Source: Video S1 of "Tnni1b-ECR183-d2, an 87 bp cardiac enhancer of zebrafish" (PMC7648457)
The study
The authors look for short, distant, evolutionarily conserved DNA regions that might regulate tnni1b, a troponin I gene whose loss was already known to disturb zebrafish heart development. They test candidate fragments for the ability to switch on a GFP reporter in living embryos.

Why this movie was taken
It shows one live embryo at 24 hours post-fertilization (hpf), after injection at the one-cell stage with tol2 mRNA and a reporter construct. In the construct, an 87 bp truncated fragment, tnni1b-ECR183-d2, is placed with the basic promoter E1b and GFP; GFP reports where the fragment drives expression. This is transient expression in an injected embryo, not a stable line. Single panel, fluorescence microscope (Leica 205C); the embryo outline is visible on a yellow-green background and the reporter signal appears green to cyan. Companion videos show 48 and 72 hpf. The paper says black dots are impurities on the lens. No clock or scale bar is visible in the frames seen; the frame interval is not stated.

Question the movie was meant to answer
Where in the living embryo, if anywhere, is GFP seen at this stage, and how does the signal behave over the recording?

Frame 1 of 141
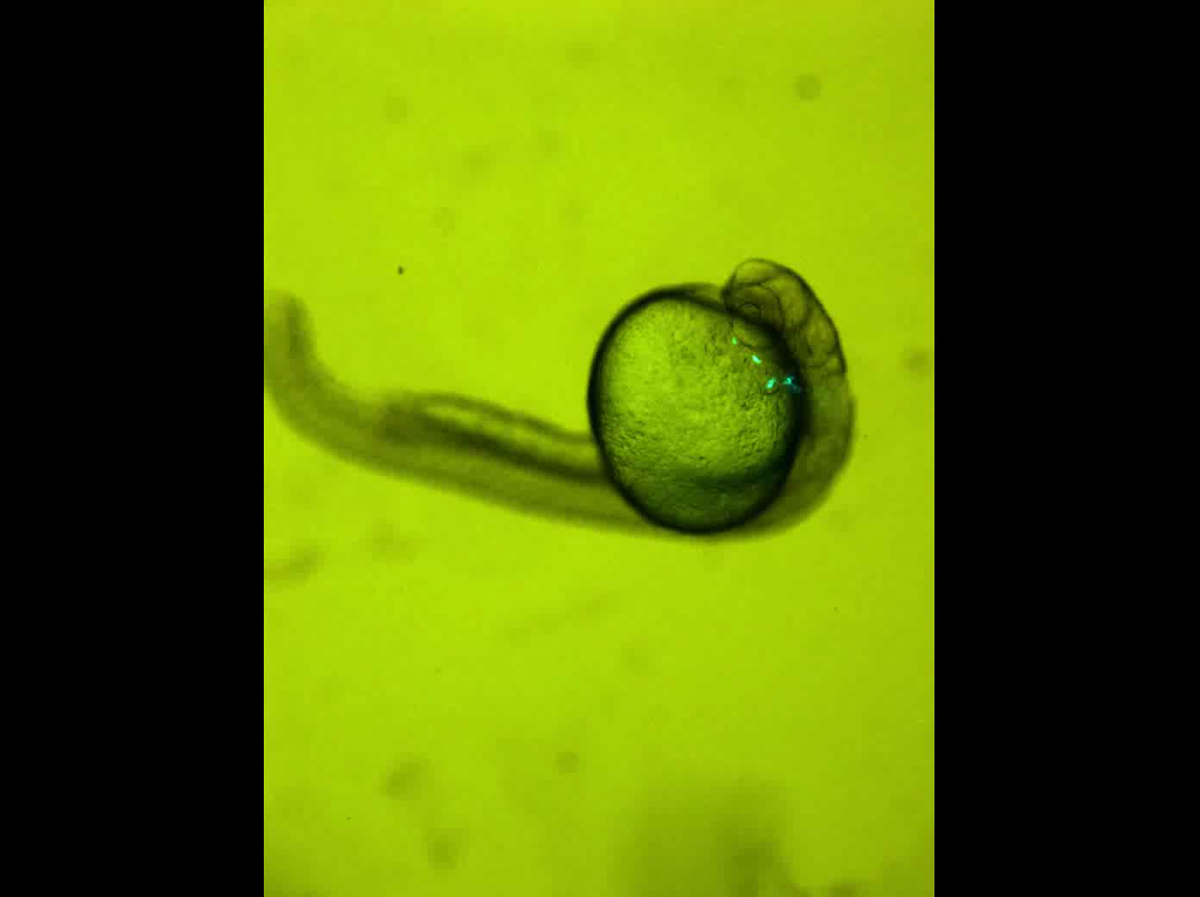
The embryo is at the stage when its heart has only just begun to work. In zebrafish generally, cardiac precursors merge at the midline and form a simple tube that starts contracting at about 24 hpf, lying over the anterior yolk beneath the head, with its venous end angled to the left. Its cardiomyocytes are assembling sarcomeres, in which troponin I holds back contraction until calcium binds the troponin complex. The experiment asks whether the 87 bp fragment can recruit transcription factors that switch on the weak E1b promoter in particular cells.

Here the eye and brain are outlined, the yolk is still large, and the tail has straightened away from it, as expected for this age. GFP marks only a few cells or small clusters, strung from below the eye across the anterior yolk toward the back of the head; trunk and tail show no clear signal. That row fits the path of the heart tube, and its gaps fit mosaic inheritance of injected DNA, so unlabelled neighbours need not lack enhancer activity. Position alone cannot exclude pericardial, skin or yolk-surface cells. Rhythmic, coordinated displacement of these cells would be much stronger evidence for myocardium; one frame cannot show it.

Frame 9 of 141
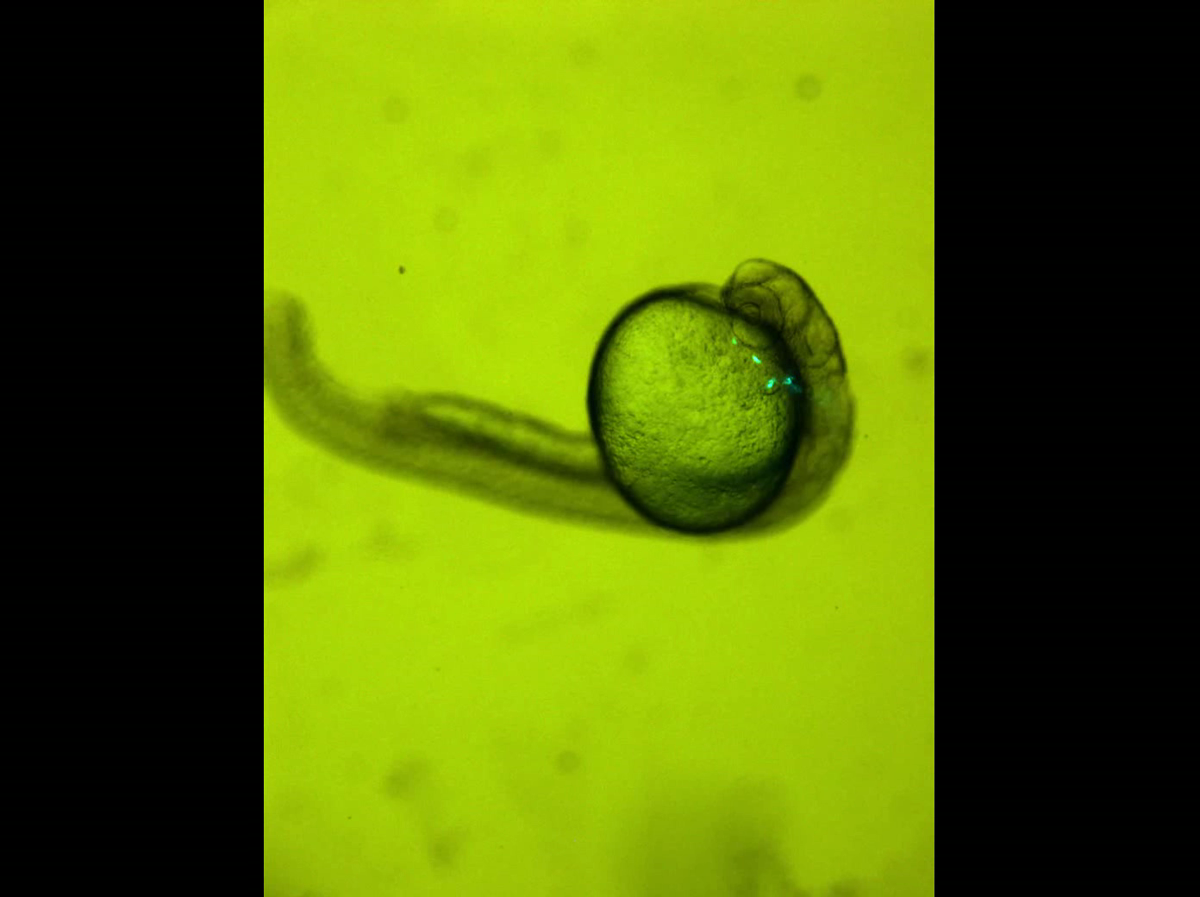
The GFP-positive cells hold their places across the anterior yolk, with no resolvable contraction or migration: the spacing between the spots stays the same, and the head and yolk are still too. This does not count against a cardiac identity. In zebrafish generally, the newly beating heart tube contracts slowly and weakly, on the order of once a second. If the movie was taken near video rate, which is a guess because the interval is not stated, these few frames could fall between beats.

The steady brightness is also expected. GFP is a stable protein that accumulates over hours, so the signal reports past and continuing expression from the fragment, not moment-to-moment enhancer activity. A very faint haze beyond the yolk edge, beside the brightest cluster, may come from deeper or weakly expressing cells, but it is too close to background to count as new expression.

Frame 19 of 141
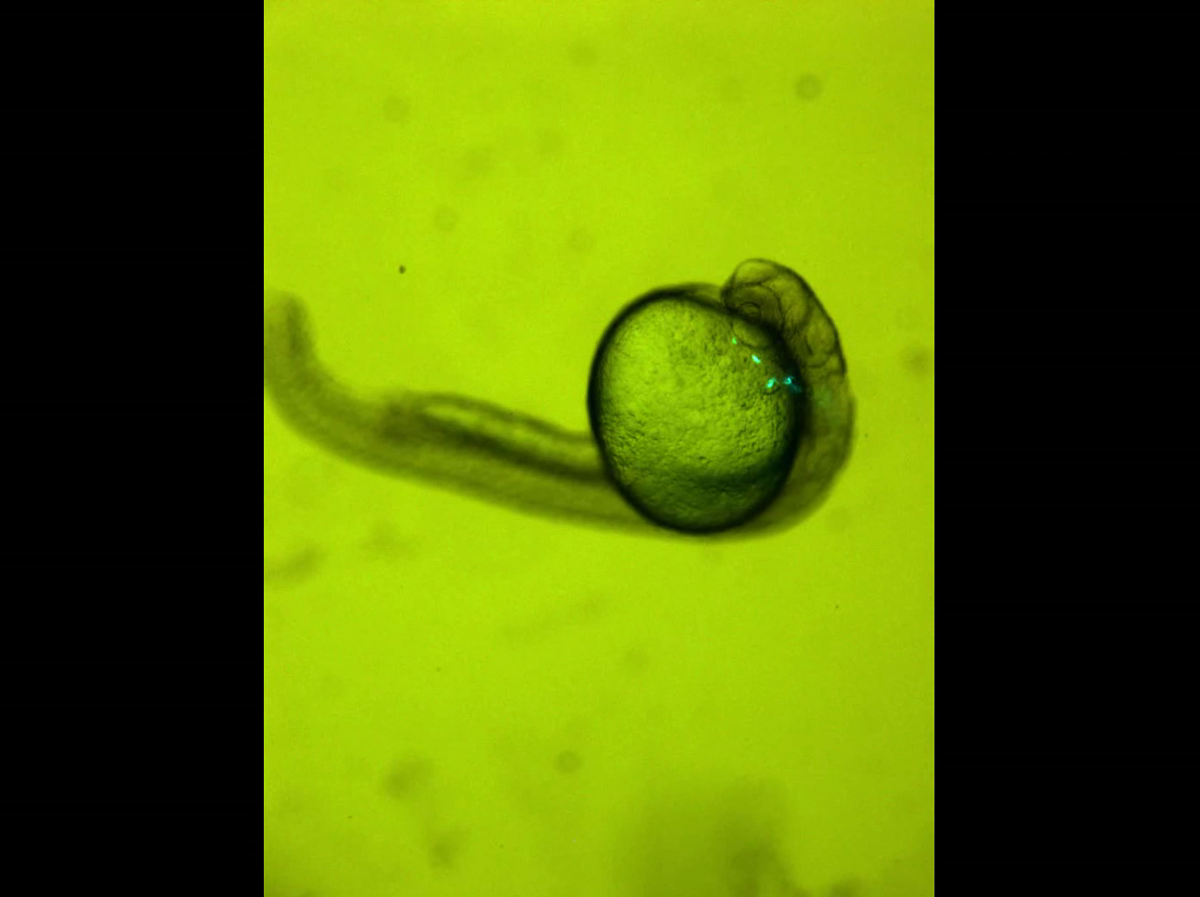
The GFP-positive cells stay in the same row over the anterior yolk, with no displacement or brightness change beyond frame-to-frame flicker, so this stretch still shows no heartbeat and no new cells switching on the reporter. If these cells are in the heart tube, either their contractions are too small to resolve at this magnification, or the beat falls outside the short time covered. Non-contractile cells lying on the yolk or in the pericardium would look just as still, so their identity remains open.

The trunk and tail are also motionless. Zebrafish embryos of this age generally still make spontaneous coiling movements driven by spinal motor circuits, but these become infrequent by about 24 hpf, so a quiet interval is unremarkable; anaesthetic is another possibility, though none is mentioned. This stillness helps the test: with the body at rest, any later rhythmic shift confined to the GFP-positive cells could not be blamed on the whole embryo moving.

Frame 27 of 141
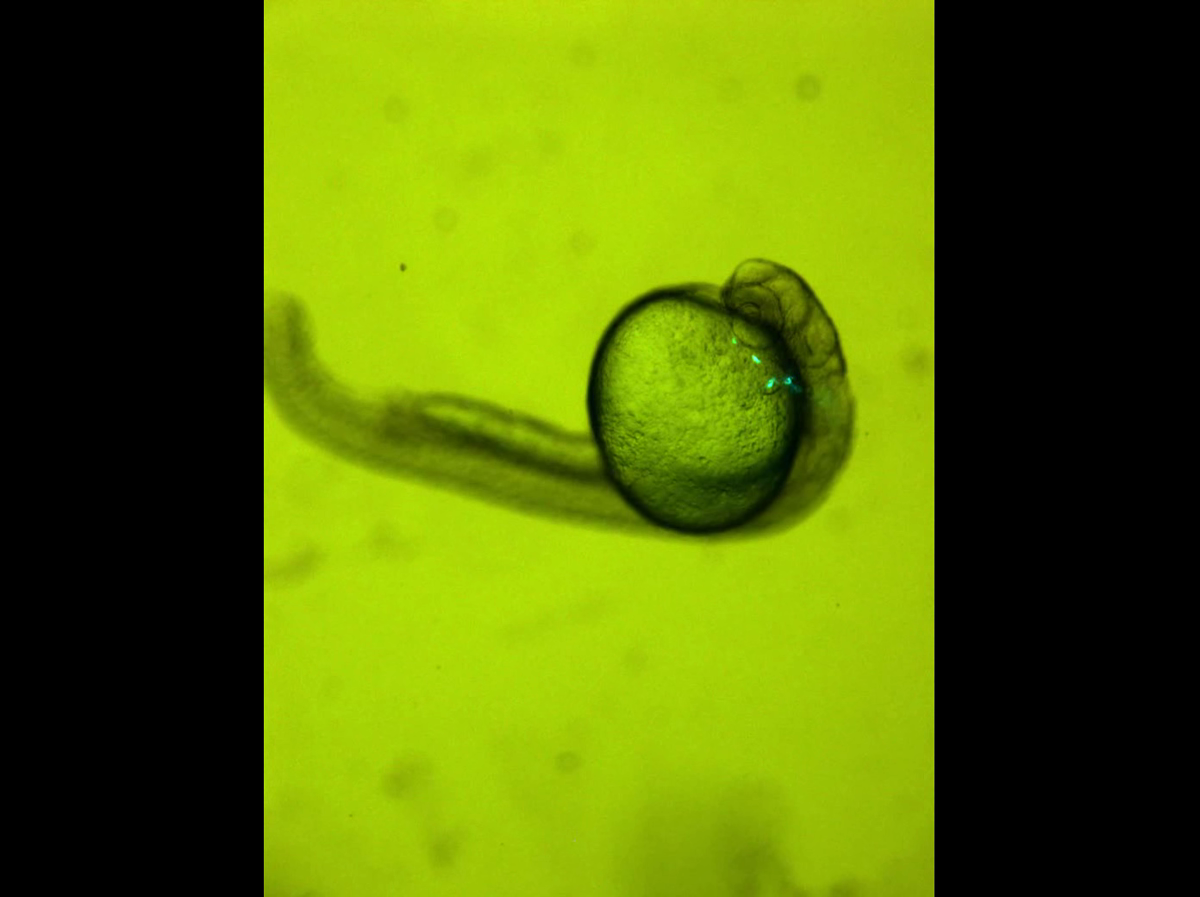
The GFP-positive cells again keep their spacing and brightness across the anterior yolk, and the embryo neither twitches nor coils. This interval therefore adds no evidence of a heartbeat, and no new cells become visibly GFP-positive.

The silent trunk is worth considering alongside the labelled row. In zebrafish generally, somitic muscle is already differentiated and contractile by 24 hpf, so a fragment active in striated muscle at large might be expected to light some fibres along the body. None is visible beside the yolk extension or in the tail, which leans toward activity restricted to anterior cells. The evidence is weak, though: the trunk is out of focus, so dim fibres could be missed, and mosaic inheritance may have left few somite cells carrying the construct. Several embryos with the same pattern would be needed to separate true tissue specificity from chance inheritance.

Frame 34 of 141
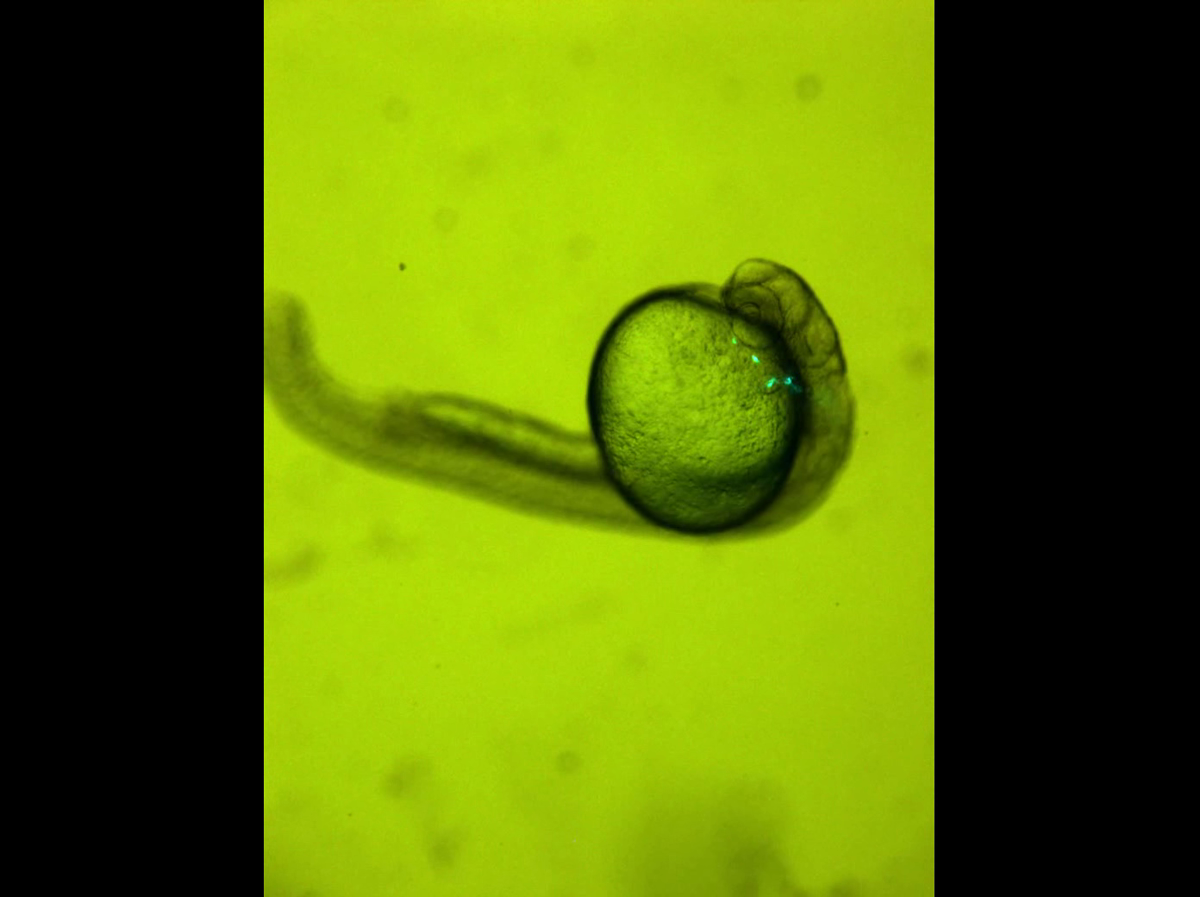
The GFP-positive cells stay at rest over the anterior yolk for most of this interval, but the last frame brings a first small change. The second labelled cell from the eye dims slightly and edges toward the eye, and the next cell along shows a barely detectable shift, while the outermost cell at the yolk margin holds still. The change is only just larger than the variation seen at rest, so it could be the start of a local pull or nothing at all. No further cells become visibly GFP-positive.

The compact form of the signal does narrow one alternative. In injected zebrafish generally, the yolk syncytial layer can take up plasmid and express it nonspecifically, but its nuclei share one cytoplasm, so GFP made there would be expected to spread as a broad glow over the yolk. Here the signal stays in discrete spots with unlabelled yolk between them, which fits separate, membrane-bound cells better. Those cells could still be cardiomyocytes, pericardial cells or overlying skin. Without an embryo carrying E1b-GFP alone, this movie also cannot show how much of the expression depends on the 87 bp fragment rather than on the DNA surrounding each insertion.

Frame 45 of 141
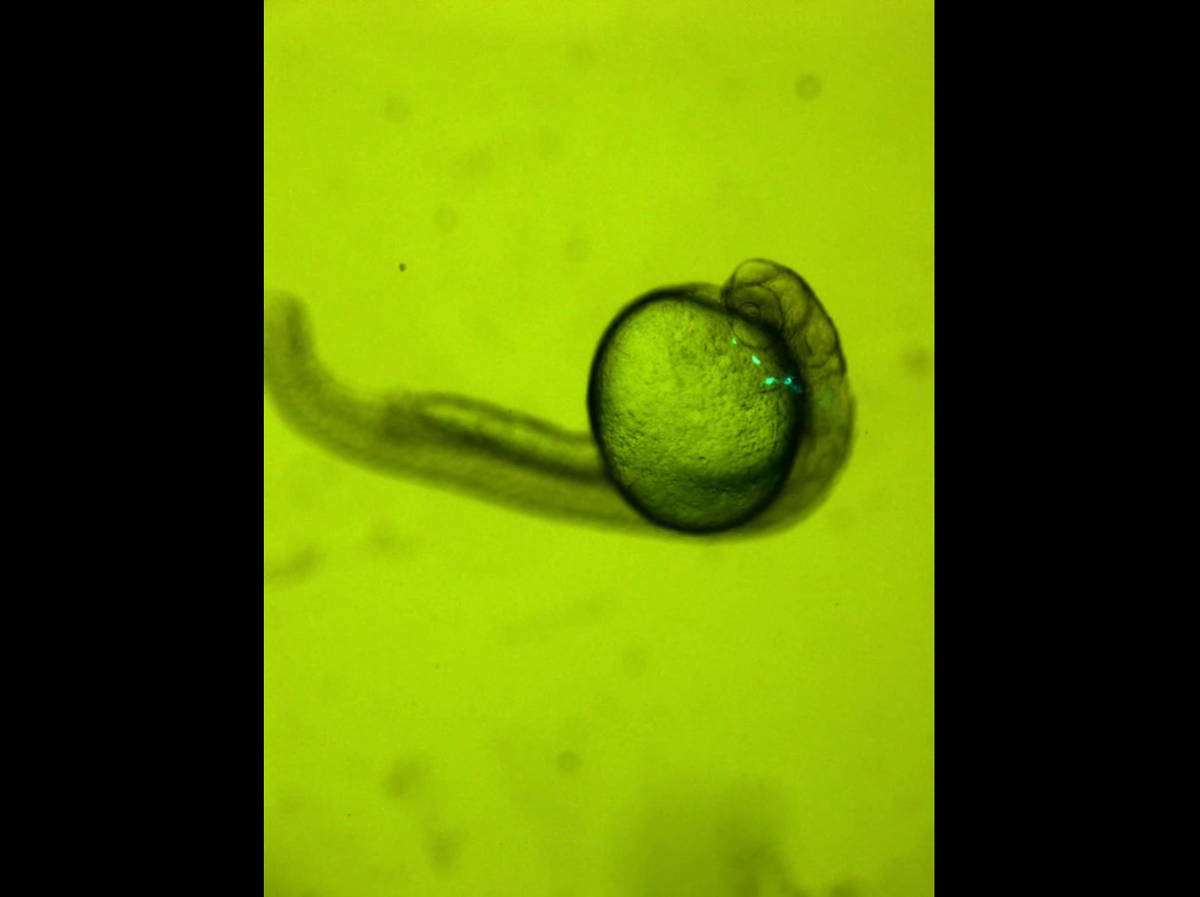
Part of the GFP-positive row now contracts: the yolk-side cell of the brightest cluster is drawn toward the head side, and it turns from a tilted, upright shape to a flattened one, almost level with its neighbour at the yolk margin. The labelled cell between it and the eye moves the opposite way, so the two approach each other, while the cell nearest the eye, the outermost cell at the yolk margin, the head and the yolk hold still. Cells converging within one short stretch of tissue fit active shortening of a heart-tube wall. A whole-body twitch would move everything together, and a focus change would not bring two neighbours toward each other.

The movement builds over successive images and clearly exceeds the variation at rest, so it is real motion rather than flicker. It could be the first beat caught in this recording. One movement cannot show rhythm, though, and a non-muscle cell lying on contracting wall could be carried along. No new GFP-positive cells appear, and trunk and tail remain without clear signal.

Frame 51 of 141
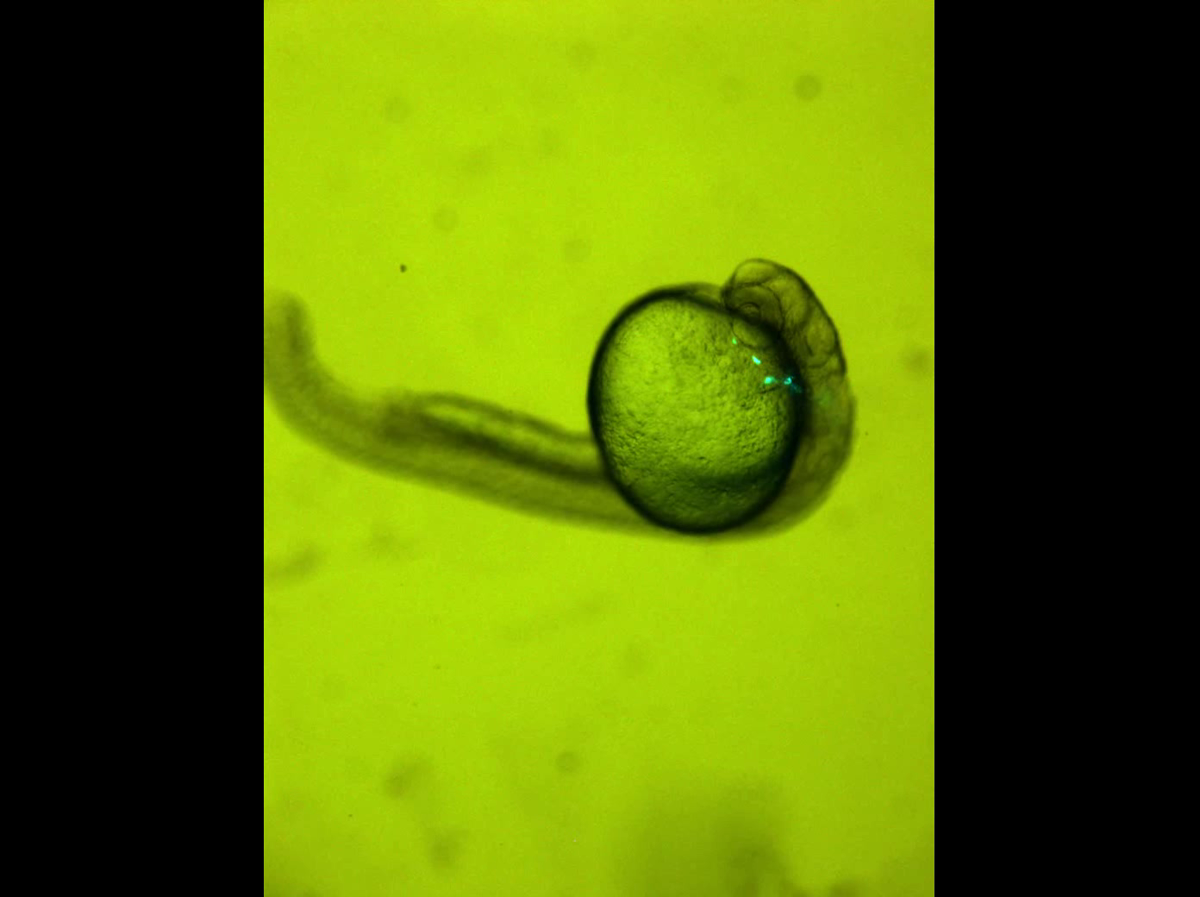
The contraction continues and nears its peak. The yolk-side cell is carried further toward the head side and also away from its neighbour at the yolk margin, and its distance to the labelled cell nearer the eye is now about 18% shorter than at rest. Meanwhile the gap to the cell at the yolk margin has begun to widen. Shortening of one stretch while the adjacent stretch is pulled longer is what a local contraction in a continuous wall would produce.

The first stretch to shorten, very slightly, was the one nearest the eye, and the shortening now lies further along the row. In zebrafish generally, early heart contractions are slow and peristaltic and start at the venous pole (PMC7914448). The order seen here fits such a wave if the venous end lies on the eye side, which is probable but not marked in this embryo. Head, yolk and trunk hold still, and no new cells become visibly GFP-positive.

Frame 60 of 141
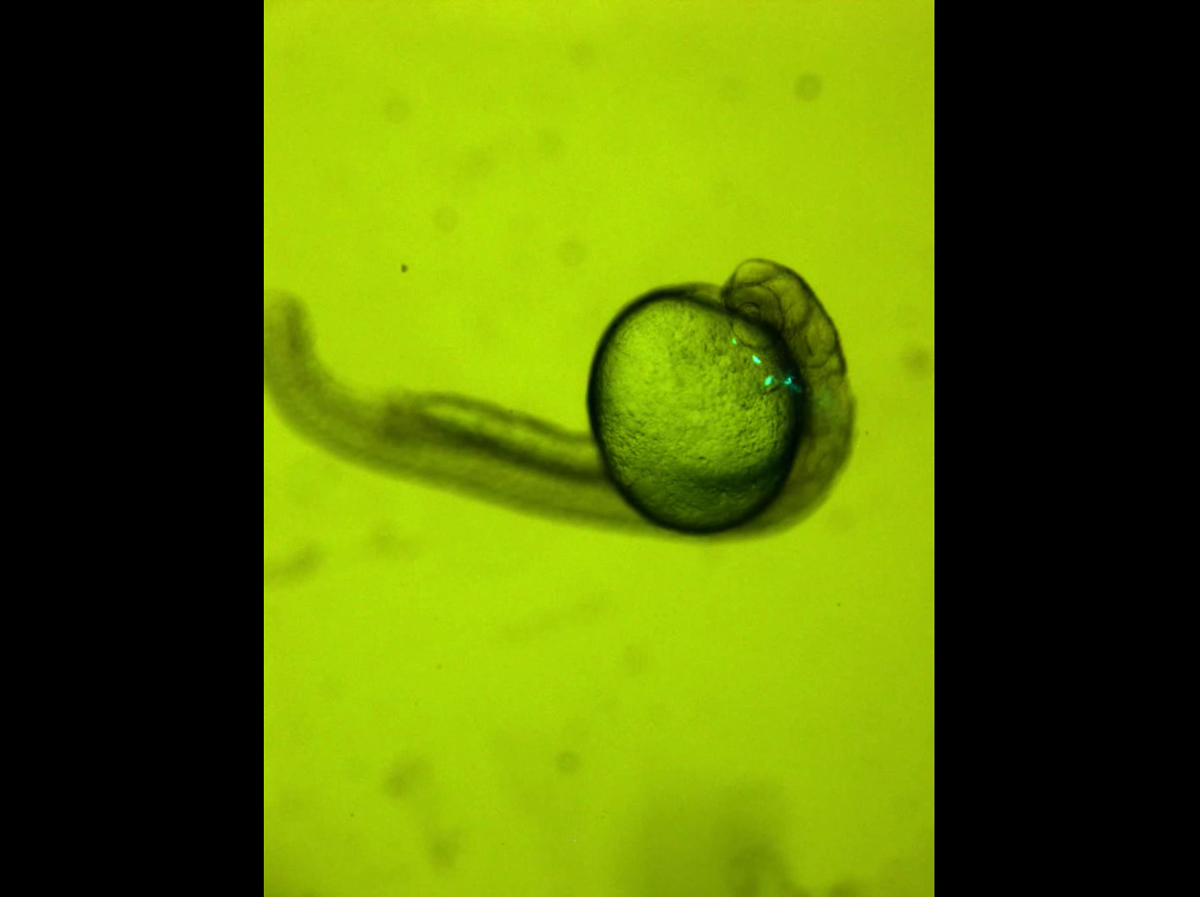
The contraction reaches its maximum and then begins to release. The yolk-side cell is held at its greatest displacement for most of this interval, about half its own length from where it rested, and in the last frame it starts back, changing from flattened to upright again. The labelled cell nearer the eye has also begun to settle back, slightly earlier. Relaxation that starts in the same order as contraction fits a wave passing along the row.

This also tests the idea that the labelled cells are wandering blood-lineage cells. In zebrafish generally, primitive macrophages crawl over the yolk around this age, but a crawling cell would be expected to move on rather than be pulled and then turn back together with a neighbour. Cells anchored in, or attached to, contracting tissue explain this better. Head, yolk, the cell nearest the eye and the cell at the yolk margin remain nearly still.

